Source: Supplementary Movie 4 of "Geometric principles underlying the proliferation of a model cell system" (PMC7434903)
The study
The authors grow Bacillus subtilis L-forms (variants without a cell wall, which can divide without the FtsZ division machinery) in microfluidic devices, and test how the shape imposed on the cells affects growth, chromosome segregation and division.

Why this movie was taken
It is one of the recordings of chromosomes in L-forms confined to narrow channels. Strain 4739 (LR2 ΩamyE::neo hbsU-gfp) grows at 32 °C in straight channels moulded in agarose (Chip No. 2; 0.8, 0.9 and 1.0 µm wide, about 1.6 µm high), which open into gutters carrying flowing medium. Left: bright field, showing cells and channels. Right: HU-GFP, a fluorescent DNA-binding protein that marks the chromosomal DNA (nucleoids), in grey scale. One image every 5 min; no clock is visible in the frames supplied. Scale bar, where shown, 5 µm. One figure legend cites this movie number for a 2.0 µm channel, but the movie's own description and the frames fit narrow channels.

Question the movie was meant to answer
How are the nucleoids arranged in L-forms confined to narrow channels, and does their arrangement change as the cells grow?

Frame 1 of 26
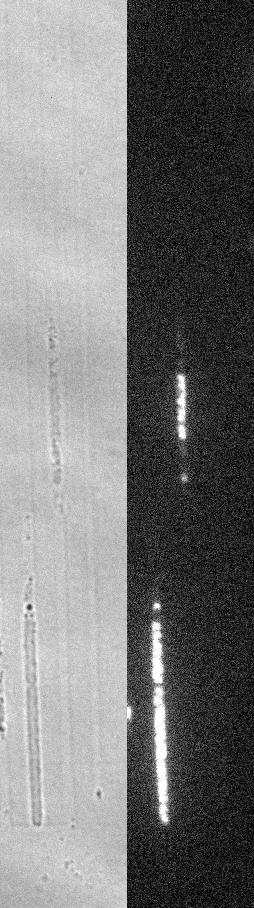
These Bacillus subtilis L-forms are bounded only by a membrane, so the agarose channel takes over the wall's role and moulds each cell into a rod. Their growth makes cytoplasm and membrane and replicates DNA, but without a wall to set their diameter, unconfined L-forms become irregular, and membrane made in excess of volume is known to let them divide without FtsZ (PMC5390494). HU-GFP binds along the chromosome, so it reports where the nucleoids lie. The experiment asks whether a tube about one nucleoid wide forces sister chromosomes to separate along a single axis, and whether that order survives growth.

The larger L-form already fills its channel as a long cylinder, ending near what is probably the gutter. It carries many chromosomes: its HU-GFP forms a single-file column, nearly continuous, with a few narrow gaps and notches. Much of the signal is saturated, which may hide other gaps. The main gap, about a third of the way from the inner end, coincides with a fine cleft in the bright-field outline, so this may be two abutting cells or one constricted cell. One frame cannot separate these. At its inner end sits a small, separate DNA-containing body, perhaps a vesicle shed earlier. Deeper in the array, a second L-form holds a shorter row of nucleoids, flanked by granular material with little DNA that could be vesicles or lysed remnants.

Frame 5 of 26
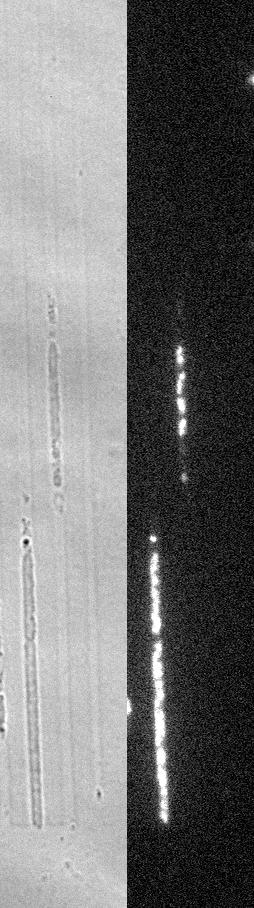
Both L-forms are growing by lengthening, because the agarose prevents them from widening. Over about 20 min the larger cell's HU-GFP column lengthens by roughly a third. Its gutter-side end stays put while its inner end advances, pushing the small DNA-containing body ahead of it. The stretches on either side of the main gap lengthen by similar proportions, so growth is spread along the cylinder and is not confined to the advancing tip.

That gap persists and coincides with a faint notch in bright field, so it is probably a boundary between two abutting cells, though a constriction in one cell would look similar.

The deeper L-form lengthens similarly, displacing the granular material ahead of it while the remnant behind stays still. Its DNA now forms four well-separated nucleoids in single file. They were partly distinguishable at the start, so this mainly shows sister chromosomes being spaced along one axis as cytoplasm accumulates. Some bleaching of the near-saturated signal could also sharpen the gaps.

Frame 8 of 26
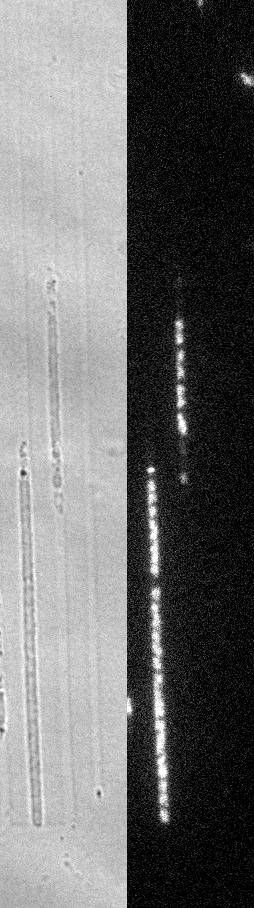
Both L-forms keep elongating inward while their gutter-side ends stay put. Over 15 min each DNA column lengthens by about a quarter, close to the earlier rate relative to its length, as expected if growth occurs throughout the cell.

The new feature is finer spacing of the chromosomes. In the larger L-form, the nearly continuous HU-GFP column resolves into a chain of compact nucleoids, all still in single file. In the deeper cell, most of the four nucleoids lengthen and become two-lobed, probably as replicated sisters move apart along the only axis available. A narrow tube leaves them little room to pass or lie side by side. Dimming from saturation could exaggerate this beading, but not the lengthening of the rows.

The main gap widens. Its bright-field cleft is less sharp than before, though a faint mark remains, so a boundary between two cells stays likely and a DNA-free stretch within one cell stays possible. The two sides no longer keep pace: the stretch on the gutter side lengthens by nearly a third while the inner one gains only about a tenth, as two separate cells growing at different rates might.

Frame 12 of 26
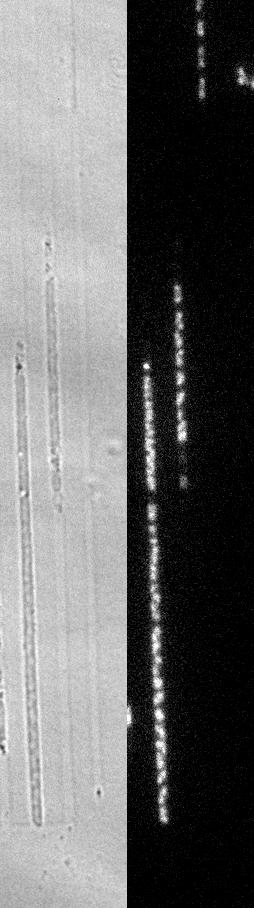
All the L-forms keep elongating without losing the linear order of their chromosomes. Over 20 min the two established DNA rows lengthen by about a third. Only their inner ends advance, but in the larger cell the main gap is carried inward too, so material is being added along the cylinder and not just at the tip. In the deeper cell the two-lobed nucleoids resolve into about seven mostly distinct masses, and the one nearest its gutter-side end is now pulling apart, which supports sister separation along the channel.

In the larger cell, the stretch on the gutter side of the main gap still lengthens faster than the inner one. Its chromosomes form a chain of slightly tilted beads, while the inner DNA stays nearly continuous, so spacing is uneven. A refractile body appears at the main gap and moves inward with it, as expected if something is trapped at a boundary between two cells; a vesicle excluding DNA would fit too. A second such body lies deeper, without a clear DNA gap, so refractile bodies alone do not prove a boundary.

A third L-form has advanced into view from the far side since about 40 min, with compact, widely spaced nucleoids. Its DNA row is thinner than the others, so its channel is perhaps narrower.

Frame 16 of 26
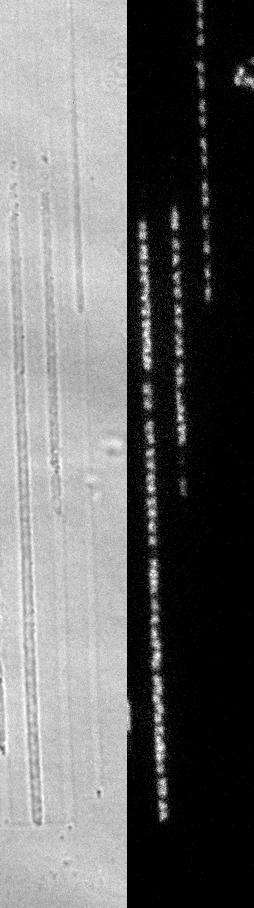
The L-forms turn growth along their whole length into movement of one free end, while their chromosomes stay in single file. Over 20 min the larger cell's DNA row lengthens by about a third and the deeper cell's by nearly half. The larger cell's main gap travels far inward as the DNA on its gutter side lengthens by more than a third and the inner DNA by somewhat less.

In the deeper cell, two-lobed nucleoids pull apart into more numerous, smaller masses, as expected if replicated sisters keep separating along the channel. The larger cell's row is less regular: nucleoids tilt and zigzag across the tube, with wider gaps between clusters. The main gap still aligns with a bright-field pinch, present in most frames so far, which makes a boundary between two abutting cells likely, though not proven.

The compact DNA-containing body at the larger cell's tip vanishes within one five-minute interval, around 70 min, after riding ahead of the cell since the start, probably by lysis. The third L-form advances with increasing speed. Its nucleoids near the tip spread apart by about half and become two-lobed, so this part elongates too, but that stretching accounts for little of the advance; growth out of view probably pushes it forward.

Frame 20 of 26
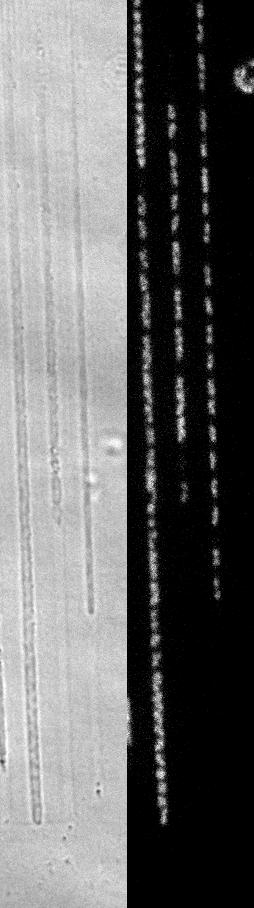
The L-forms keep converting growth along their length into tip movement, and their chromosomes show no overtaking. The deeper and third cells keep a clean single file; in the larger cell the crowded nucleoids zigzag across the tube, so its order is looser. The larger cell's DNA row lengthens by more than a quarter in 15 min before its tip leaves view. Its main gap travels far inward and widens, with small, well-spaced nucleoids beside it on the gutter side, while DNA on its inner side stays crowded. Confinement therefore fixes chromosome order but not spacing. Bright field shows a dark pinch at the gap until about 85 min, after which contrast there is too poor to follow it; no division event is seen, and the likeliest reading remains a boundary present from the start.

The deeper cell's row lengthens by about two-fifths. Many of its nucleoids are now elongated or paired, with clear spaces between pairs, as expected if replication and sister separation continue as the cell grows.

The third L-form's tip now advances at a roughly steady, fast rate, driven mostly by growth out of view.

A rounded L-form at the edge of the view, too wide to be held in a narrow tube, offers a contrast: its DNA has enlarged from a small patch into a ring-like cluster, not a line.

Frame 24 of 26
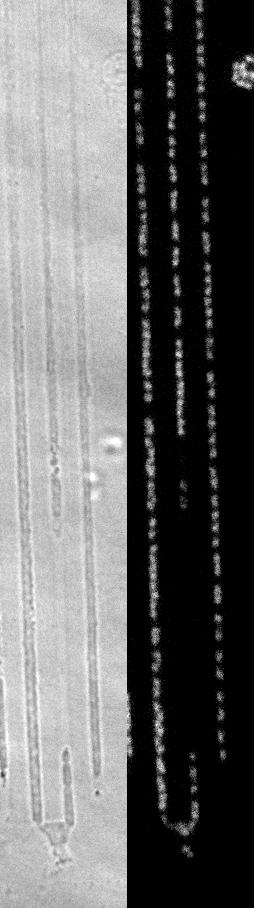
The larger L-form now appears to be growing out of its channel, after a movie spent pushing inward. Its main gap slows, stops and finally shifts slightly back toward the gutter, while irregular, DNA-containing material appears at the channel mouth. Within five minutes this material spans to the neighbouring channel and enters it as a thin rod with its own nucleoids in a row. Probably resistance at the hidden inner end redirected growth outward, though an L-form carried in by the medium could have lodged there. Outside the tube the cell outline becomes irregular; re-entry restores the cylinder and single file, so geometry imposes that order.

The third L-form's tip decelerates almost to a stop before reaching the gutter, and its visible stretch barely lengthens late on. Obstruction or slower growth could explain this. Its elongated nucleoids still resolve into smaller, often paired masses, consistent with continuing sister separation. The deeper cell keeps advancing, and its paired chromosomes stay in line until its tip leaves view.

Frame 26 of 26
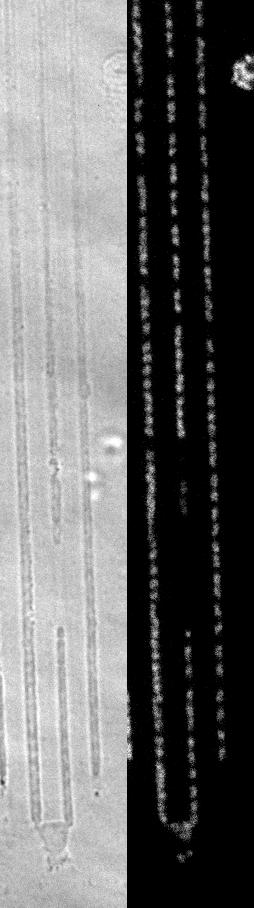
The larger L-form is now feeding its growth outward through the channel mouth. Over 10 min its DNA gaps all shift toward the gutter, the main gap, now the deepest clear one in view, only slightly and those nearer the mouth several times farther. Sliding would move them equally, so the cylinder is stretching along its length from a nearly immobile region near or beyond the main gap. If that gap is a boundary between two cells, the inner one may be jammed while the outer one grows away from it. The arm in the neighbouring channel more than doubles in length, though it advances less in the second five minutes. This makes outgrowth likelier than the lodged cell I considered earlier.

Where this L-form leaves the tube, its DNA is irregular and diffuse, but the narrow arm again carries a single row of nucleoids.

The third L-form's tip has stopped, yet its inner nucleoids move away from the gutter, farther the deeper they lie, so blocked growth is probably redirected there too. A stationary dark particle lies just ahead of the tip and could be, or mark, an obstruction, though they do not visibly touch. In the deeper cell, elongated nucleoids split into pairs while moving inward, consistent with continuing segregation. Growth therefore changes nucleoid number and spacing, while confinement keeps the single file.

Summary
These wall-less L-forms grow along their length, and the narrow agarose channel turns that growth into elongation and lines up their chromosomes. At 0 min, the larger cell's HU-GFP forms a nearly continuous column. Its DNA row is about 1.7 times longer by 35 min and three times longer by 75 min. The deeper cell's row lengthens nearly fivefold by 95 min. Both rows grow roughly exponentially, with doubling times near 40–50 min, as expected if material is added throughout the cell.

As cytoplasm accumulates, nucleoids lengthen, become two-lobed and resolve into smaller masses, probably separating sisters. A third L-form enters view around 35–40 min, advances quickly, then stalls short of the gutter by about 115 min. Between 110 and 115 min, the larger cell's inward movement reverses. It appears to grow out through the channel mouth and into the neighbouring channel. DNA is irregular at the mouth but linear inside the new arm. No division event is clearly visible.

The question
The nucleoids lie in single file along each channel, and this order persists as the cells grow. Frames 8, 16, 20 and 26 show it in several channels. The file is cleanest in the third cell; in the larger cell crowded nucleoids zigzag across the tube. Nucleoid number and spacing do change: frame 1's nearly continuous column becomes discrete beads, with uneven gaps, by frames 8–16. The deeper cell's row shows the increase in nucleoids most clearly. At the channel mouth in frame 26, the arrangement loosens, then becomes linear again in the neighbouring arm. A rounded L-form at the edge of the view, not held in a narrow tube, instead packs its DNA into a ring-like cluster by frame 20. Both support confinement as the cause.

The movie answers the arrangement question clearly but segregation only partly. Early saturation hides gaps, overlap through the 1.6 µm depth is unresolved, and replication is not measured.

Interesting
Blocked growth may find another outlet. The larger cell's DNA gaps shift toward the gutter by unequal amounts as the new arm extends, least at the main gap and most near the mouth, suggesting stretching from a nearly immobile region deep in the channel. The third cell's DNA moves inward once its tip stalls. I am fairly confident of outgrowth, less so of the cause. A membrane dye and imaging of the whole channel could test continuity and obstruction.

The main DNA gap is probably a boundary between two abutting cells. A bright-field cleft, refractile body or pinch sits at it in most frames up to about 85 min, and the DNA on its inner side lengthens more slowly (doubling in about 60 min, against 43 min on the gutter side). A chromosome-free constriction in one cell is not excluded. Membrane dye, or photobleaching cytoplasmic GFP on one side, would show whether cytoplasm is shared.

Nucleoid spacing differs between L-forms: at 75 min the third cell's nucleoids are slender and well separated, while the larger cell's are crowded. A narrower channel could spread the same DNA over more length, or DNA content per volume could differ. The difference is visible, but its cause is a guess. Measuring channel width, DNA per cell volume and origin and terminus positions would separate these.

